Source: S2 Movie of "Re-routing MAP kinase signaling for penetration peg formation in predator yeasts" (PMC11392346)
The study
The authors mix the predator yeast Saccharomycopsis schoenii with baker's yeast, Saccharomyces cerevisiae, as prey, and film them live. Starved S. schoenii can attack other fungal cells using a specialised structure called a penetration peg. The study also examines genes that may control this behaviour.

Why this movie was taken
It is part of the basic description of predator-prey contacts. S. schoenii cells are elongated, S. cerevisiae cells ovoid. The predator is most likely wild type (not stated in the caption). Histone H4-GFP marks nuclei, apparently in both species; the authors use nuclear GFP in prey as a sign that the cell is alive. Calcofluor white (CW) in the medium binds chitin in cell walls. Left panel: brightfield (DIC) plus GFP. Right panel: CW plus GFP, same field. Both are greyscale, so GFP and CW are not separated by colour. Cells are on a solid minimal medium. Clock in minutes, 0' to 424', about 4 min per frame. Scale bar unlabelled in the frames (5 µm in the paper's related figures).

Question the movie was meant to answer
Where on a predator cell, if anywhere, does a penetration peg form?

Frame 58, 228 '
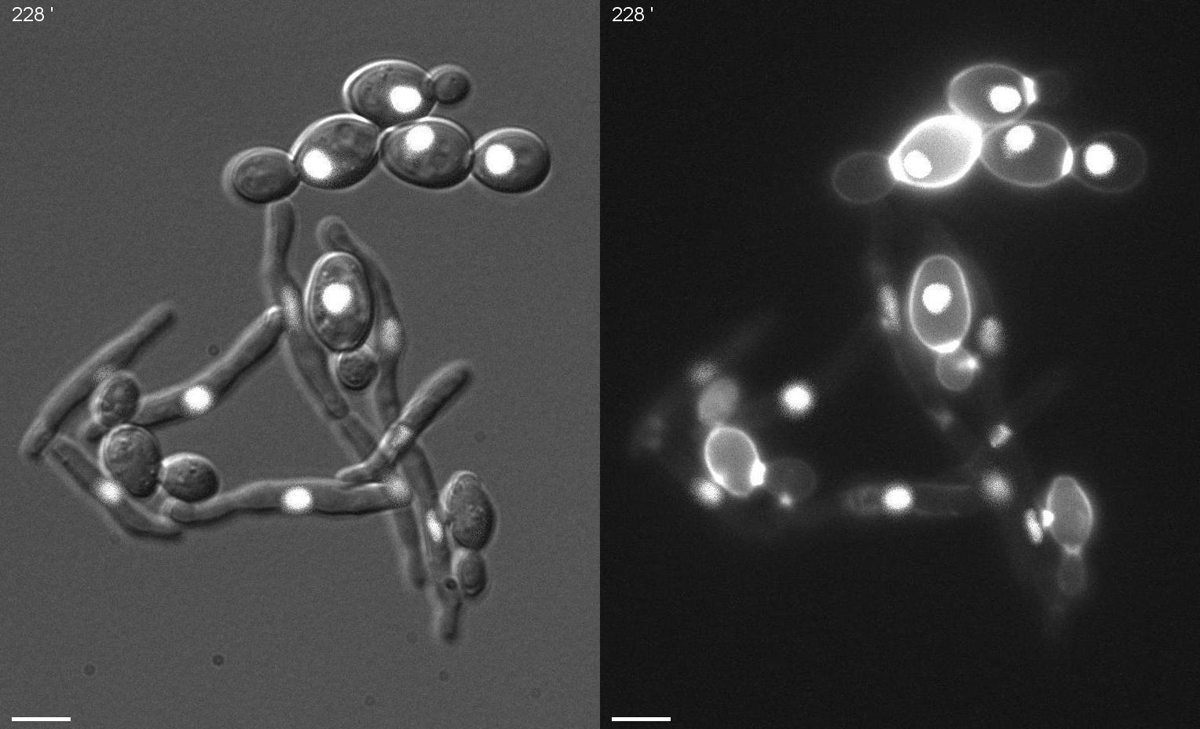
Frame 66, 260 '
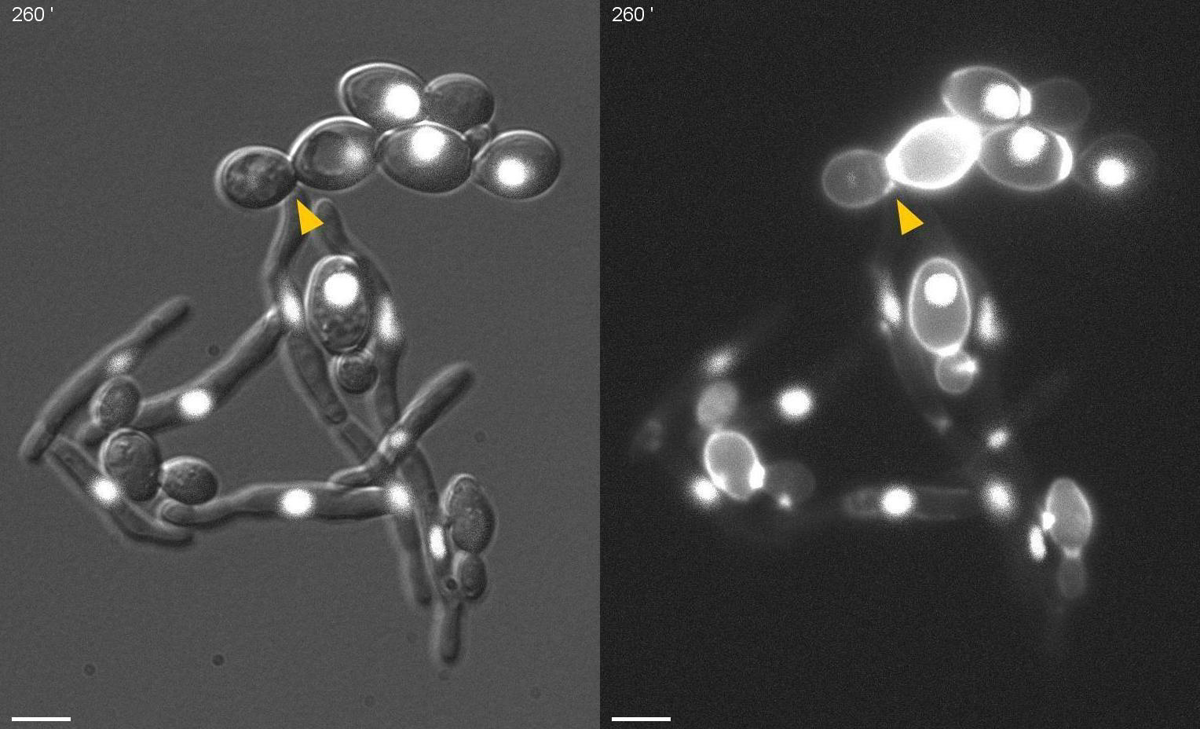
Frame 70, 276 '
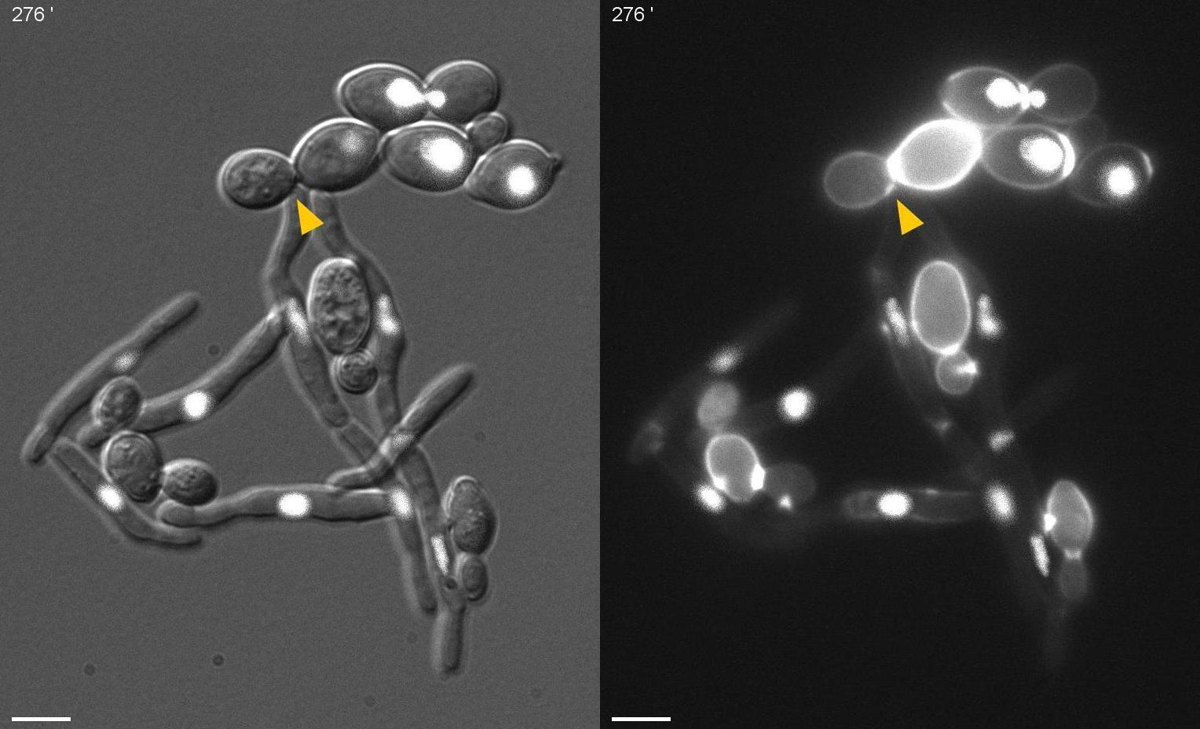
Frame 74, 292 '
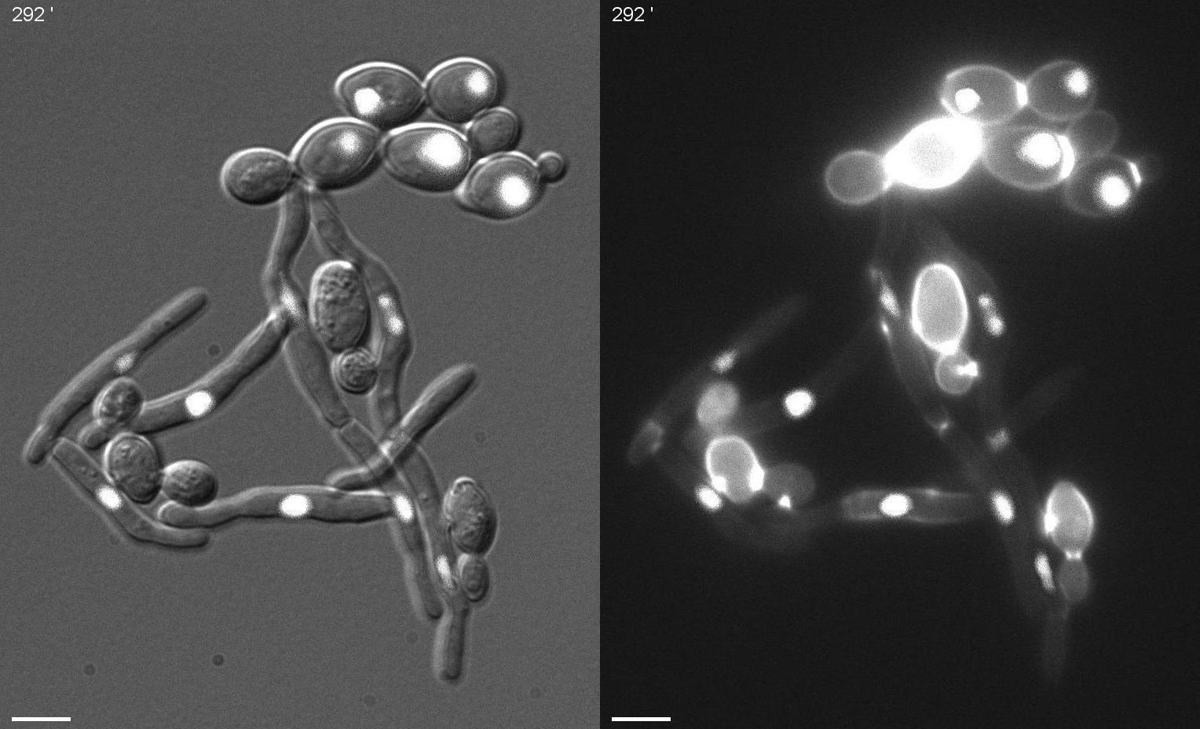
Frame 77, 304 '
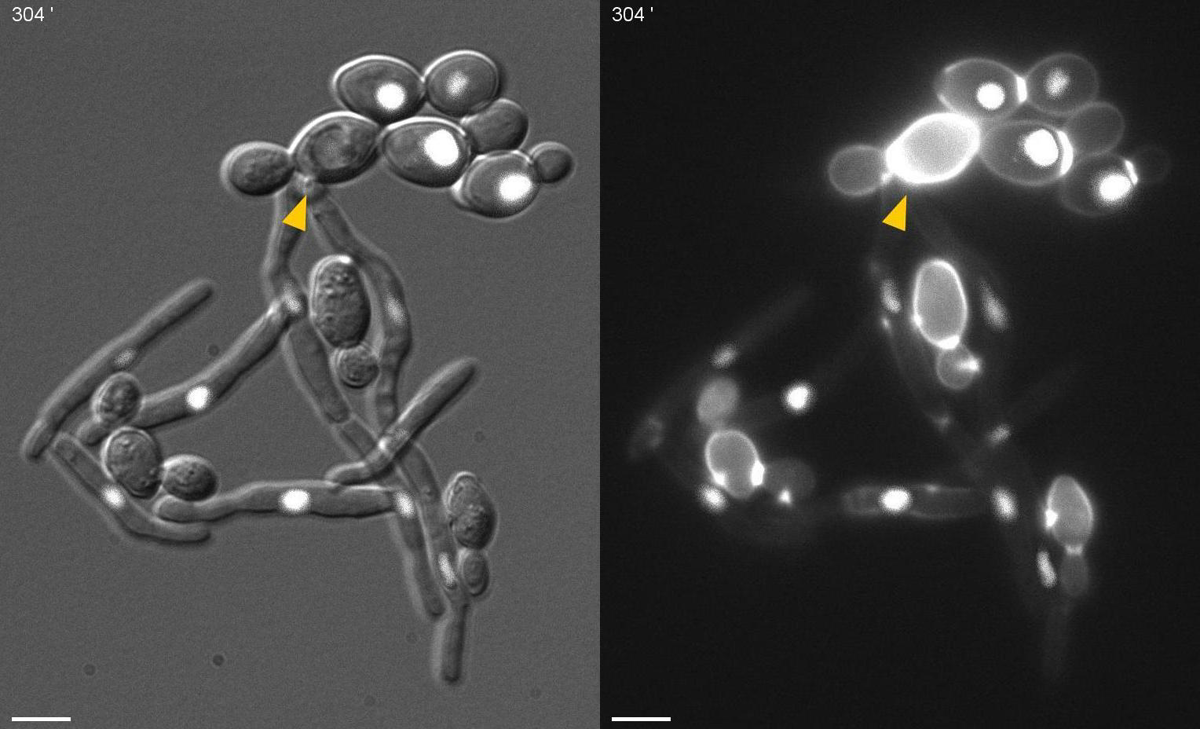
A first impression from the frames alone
A chitin-rich rod appears inside a prey more than two hours after its nucleus is lost. The spot is compact at 76' to 200' and the prey nucleus is gone by 92'. From about 216' to 224' the spot looks like a short rod pointing inward, and by 400' it spans roughly 2 µm. A prey that has lost its nucleus and cytoplasmic order is unlikely to build wall, so the late extension favours predator-made material. That suggests a peg that keeps elongating or thickening after the kill, perhaps as a feeding structure rather than only a breaching one. A focus change, rotation of the contact, or dye reaching pre-existing chitin could also produce the rod.

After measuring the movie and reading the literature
Predator's chitin mark lengthens inside dead prey
At three of six measurable attack sites, the bright chitin mark left by a predator yeast slowly reached further into the prey cell after the kill, and at one of them it became a rod about 2 µm long.

First, what limits the claim. Z-stacks, a predator-specific marker and electron microscopy are needed to say what the rod is, and none can be run here. Of six attack sites that I could measure, only three reach further into the prey with time, and only one forms a clear rod.

That one is the contact named by the first reader. In the central prey's daughter the chitin mark appears at 72-76' and the nucleus is gone by 92'. A tail pointing into the dead cell is visible from about 164-204'. Length rises from 1.42 to 2.24 µm, and the inner tip moves 1.2 µm inward relative to the prey's own septum. Width does not trend. The best control is that septum in the same frames: it becomes thinner while the peg lengthens, also when only frames before 340' are used. Brightness or focus alone would move both the same way. After about 290' the peg/septum ratio is flat, so the last part of the rise is partly display or focus.

Two other contacts agree. The left daughter's mark grows from 0.86 to 1.81 µm inward, and the first S1 peg thickens from 1.04 to 1.64 µm, although S1's rise coincides with a brighter cell interior.

Three do not agree. The S3 peg gets smaller, with drifting focus. The right prey's peg has no net gain, with its outline blurred by bright prey. The second S1 peg, followed for about 84 min, does not grow. My first draft had called two of these repeats by eye; that was wrong. A seventh site could not be judged. The mutant movies were only glanced at.

The seen part is inward lengthening of dye signal after the kill. The cause is inferred. Prey lacking a nucleus should not build wall, so late chitin addition by the predator is the leading reading, but at 0.4 it is short of even odds. A peg laid down at the kill and stained late (0.3) and rotation of the contact (0.2) remain open.

The source paper shows inward pegs as end points in Figs 1 and 3A and calls them terminal. Figs 2 and 4 follow the attack but not peg length afterwards. The nearest paper, from 2018, states that pegs 'did not grow further' after killing, from movies up to 2 h on another prey. I found no report of post-kill lengthening in the passages read. What is left as new is small: a slow lengthening at some contacts, worth a z-stack experiment.

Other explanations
1) Peg already full length at the kill, stained late: about 0.3. For: CW marks whole stems in older contacts. Against: the prey interior is already dye-bright near 90', but that reading is display-scaled and out-of-focus light contributes. Not excluded.
2) Rotation or tilt revealing a peg first seen end-on: about 0.2. For: the contact shifts in y relative to the septum (1.67, 1.41, 2.0 µm), the predator flank grows past, and 3 of 6 contacts show no growth. Against: the base lies at the cell outline early and late.
3) Focus, saturation or display scaling: about 0.05 for the whole effect, but it likely adds to the rise after 290' and to S1's late rise. Against: own-septum control thins while the peg lengthens; right-prey septum flat. Two window-based septum repeats in a check were poor because masks met window edges.
4) Prey shrinkage: about 0.03. The outer edge moves in by 0.4-0.7 µm, which would shorten the rod.
5) Prey chitin collapsing onto the peg: about 0.02, inseparable with this dye.

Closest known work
Nearest: PMC6175896 (Junker 2018; passages opened). Same predator and dye, prey Candida auris. It says 'After killing of prey cells, penetration pegs did not grow further', from movies up to 2 h. New here: at 3 of 6 contacts in S. cerevisiae prey the stained mark reaches further inward, in the central daughter from about 75-110 min after nuclear loss.
PMC11392346 (source; opened): same pegs as end points, described as terminal; no time course of peg length.
PMC6508603 (passages opened): prey vacuolarise, shrink and lose H4-GFP; no peg growth in passages found.
PMC13608737 (review, passages opened) and PMC12857228 (passages opened): no post-kill peg dynamics in passages found.
Lachance and Pang 1997: cited in these papers, not read.

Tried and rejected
My first draft counted the S3 peg and the right prey's peg as repeats by eye; measuring them did not support that. A 25% blob threshold merged the peg with the septum. The first left-daughter window clipped the spot and was redone. Daughter-width row thresholds were contaminated by predator nuclei. In a check the central-mother peg, left-pair septum and parts of the right-prey and septum series met window edges, so they are not used as clean evidence; the central septum was remeasured in a check. The central-mother spot does rise (0.60 to 1.08 µm at 80%) but is undecidable.

